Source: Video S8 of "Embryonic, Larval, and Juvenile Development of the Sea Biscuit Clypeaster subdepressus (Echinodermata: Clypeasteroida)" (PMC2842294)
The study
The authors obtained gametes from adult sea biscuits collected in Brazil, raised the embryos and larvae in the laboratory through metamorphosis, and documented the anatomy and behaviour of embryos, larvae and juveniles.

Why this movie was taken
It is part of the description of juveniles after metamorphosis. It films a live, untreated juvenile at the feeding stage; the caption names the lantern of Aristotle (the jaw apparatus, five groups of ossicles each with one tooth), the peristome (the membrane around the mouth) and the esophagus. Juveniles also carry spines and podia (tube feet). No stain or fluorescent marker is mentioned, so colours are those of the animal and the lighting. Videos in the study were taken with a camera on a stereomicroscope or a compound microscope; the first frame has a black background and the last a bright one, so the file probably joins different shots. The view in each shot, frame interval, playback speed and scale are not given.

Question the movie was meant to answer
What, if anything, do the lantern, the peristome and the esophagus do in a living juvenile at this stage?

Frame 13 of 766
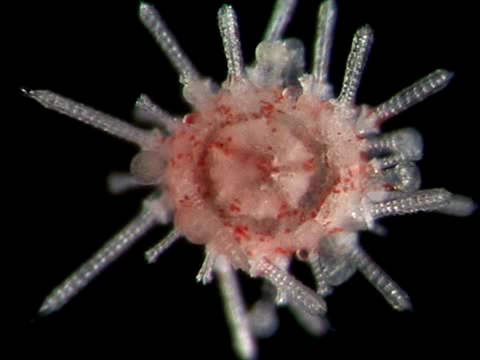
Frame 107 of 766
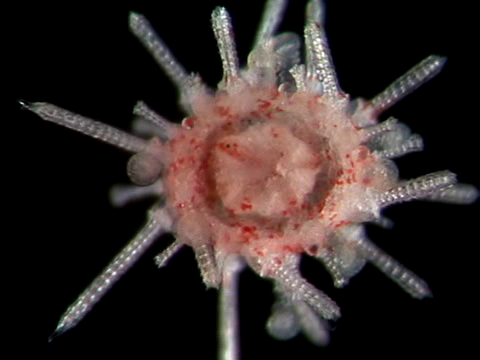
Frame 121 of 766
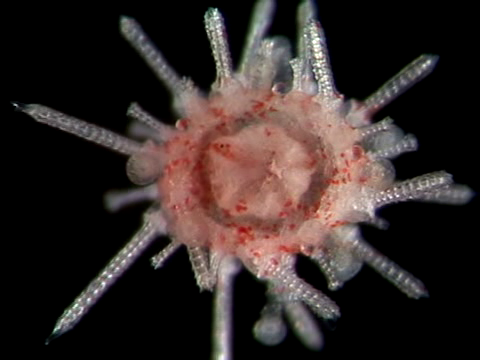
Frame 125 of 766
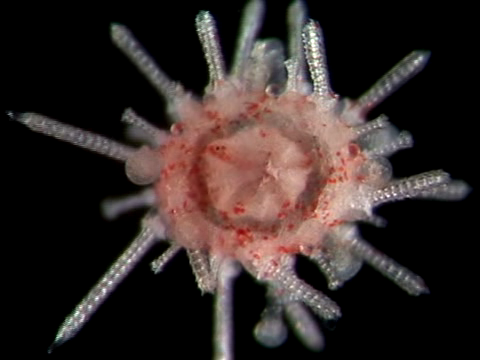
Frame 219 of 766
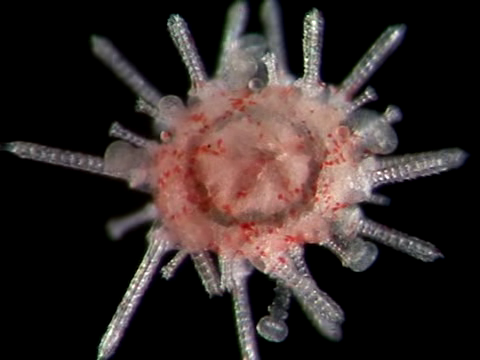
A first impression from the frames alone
The empty mouth closes, reopens and narrows while different radial grooves deepen at different times. Seen: the mouth is dark and open near 34 and closed to a star by about 98-125. It is open again by 184-206 and narrowed by 249-251, with no grain in view. The opening also looks asymmetric. In the early opening the conspicuous dark groove runs from the mouth toward the pigment patch on one side. From 163 to 227 that groove is faint and a neighbouring one, about one sector round, is deepest. Known: five jaws surround an echinoid mouth, and muscles and ligaments join and move them. Inference: the jaws or peristomial lips may part unequally, a different sector each time, instead of all five opening together. Tilt under one-sided lighting could also darken one groove and brighten another.

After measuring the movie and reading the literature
Baby sea biscuit opens and closes empty mouth
In one film of one baby sea biscuit the mouth closes once and reopens once with nothing visible in it, while an apparent swap in which fold is deepest happens as the animal turns and perhaps tilts, so it does not show that the five jaws move separately.

The first shot shows one living juvenile sea biscuit from its mouth side. What would decide the reader's idea, distances between jaws and an independent measure of body tilt, cannot be measured in this file. I stabilised the shot on the tissue around the peristome and measured the dark mouth area and the depth of each radial groove.

The mouth closes once and reopens once, then narrows partly, with no grain in view. Dark area is 484 px at frame 47, 132 at frame 111, 566 at frame 191 and 298 at frame 239. Because darkening grooves could fake this, I masked three of them: open, closed, open and end values are 179, 32, 215 and 116 px, and a 10-px disc on the mouth gives 200, 27, 236 and 140. Flank patches used as controls were not flat, but varied the opposite way. Area also halves between frames 47 and 63 while the rim's aspect hardly changes, so the cycle is not simply a change of view.

The groove claim is half right. At mid-radius the left groove fades from about 0.30 to 0.13 while its lower-left neighbour deepens from 0.16 to 0.40, a single exchange that holds in six of six settings. But the left groove is as deep with the mouth shut at frame 99 as with it open at frame 39, and close to the mouth the left sector darkens at both openings. Neither of the two openings has its own groove.

Unequal jaw movement is therefore not shown. The exchange goes with a change in pose: it correlates 0.86 with rim aspect and 0.83 with rotation. As the mouth sits on a protruding cone (Fig. 15F), a small tilt of the body or lean of the lantern would show more of one flank. This is inference. The aspect change is only about 3%, the series are single slow trends, and the two indicators of tip shift disagree. In the transmitted-light shot lumen and part of the rim moved together. Sampled frames of S9 and S10 do not resolve the mouth.

The paper already says the peristome and lantern were actively moving and cites this video; its Figures 11 to 15 add no measurement. Muscles that part and close the teeth and lateral tilting are described for regular urchins. What remains new is only the timing of one closure and one reopening in one animal.

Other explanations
1. Lantern leans inside a steady test, about 25% as a contributor (may coexist with body tilt). For: bright-point shift. Against: darkest-point shift disagrees; body pose changes over the same frames; in the transmitted shot lumen (245,195 to 222,170) and lower-left rim (215,262 to 181,232) move together f553-601, though the right rim mark hardly moves.
2. Unequal parting of jaws or lips, a different sector each time (the reader's idea), about 10%. For: lower-left groove correlates 0.58-0.91 with mouth area after f123. Against: left groove stays deep when closed; early lower-left correlation runs from -0.59 to 0.43; circular-shift fraction 0.15 for lower-left and 0.42 for left; near the mouth the left sector darkens at both openings. No jaw distance measured.
3. Local lighting or focus alone, about 10% for the groove exchange. For: flank patches brighten and darken, flank brightness correlates with the exchange (-0.86 to 0.83). Against: quadrant brightness of the test changes only a few per cent; the focus dip is confined to about f135-147.
4. Mouth cycle itself an artefact, under 5%: against it, the masked-groove test.

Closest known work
Nearest: PMC2842294 (source; passages and Figs 11-15 opened): same animal and movement, no measurement. Left as new: only the timing of one closure and one reopening and one groove exchange, a quantification of a reported movement.
PMC3356314 (passages opened): in regular urchins retractors pull teeth apart, interpyramidals and protractors draw them together; same kind of movement, muscle anatomy rather than live juvenile sea biscuits.
PMC13564506 (passages opened): states that regular lanterns protrude, tilt laterally and open and close five jaws, while the clypeasteroid lantern is flattened and non-protrusible and Scaphechinus lacks the girdle-lantern joint; adult morphology.
PMC4365025 (passages opened): compass depressor mechanics in Paracentrotus; not jaw opening.
Searches found no measured lantern movement in a juvenile clypeasteroid; only openly licensed titles and abstracts were searched.

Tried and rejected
Automatic two-peak spacing as a lighting-independent opening measure: peak identity switches, r = 0.20 with area. Groove depth against mouth area in f15-123: sign depends on radius and centre. Circular-shift test: 0.15 for lower-left, 0.42 for left, so no firm link of those grooves with opening; lower-right gives 0.03 at one setting, uncorrected for five grooves. Flank patches as flat controls: not flat. Tip shift as evidence of lean: two indicators disagree. Tilt angle from 3% aspect change: starting tilt unknown. Template tracking in the transmitted shot: rim marks move by different amounts. Pigment spots as groove edges: identities not secure. Stabilisation itself is imperfect: ring correlation 0.85-0.99 but only 33-98% inliers.

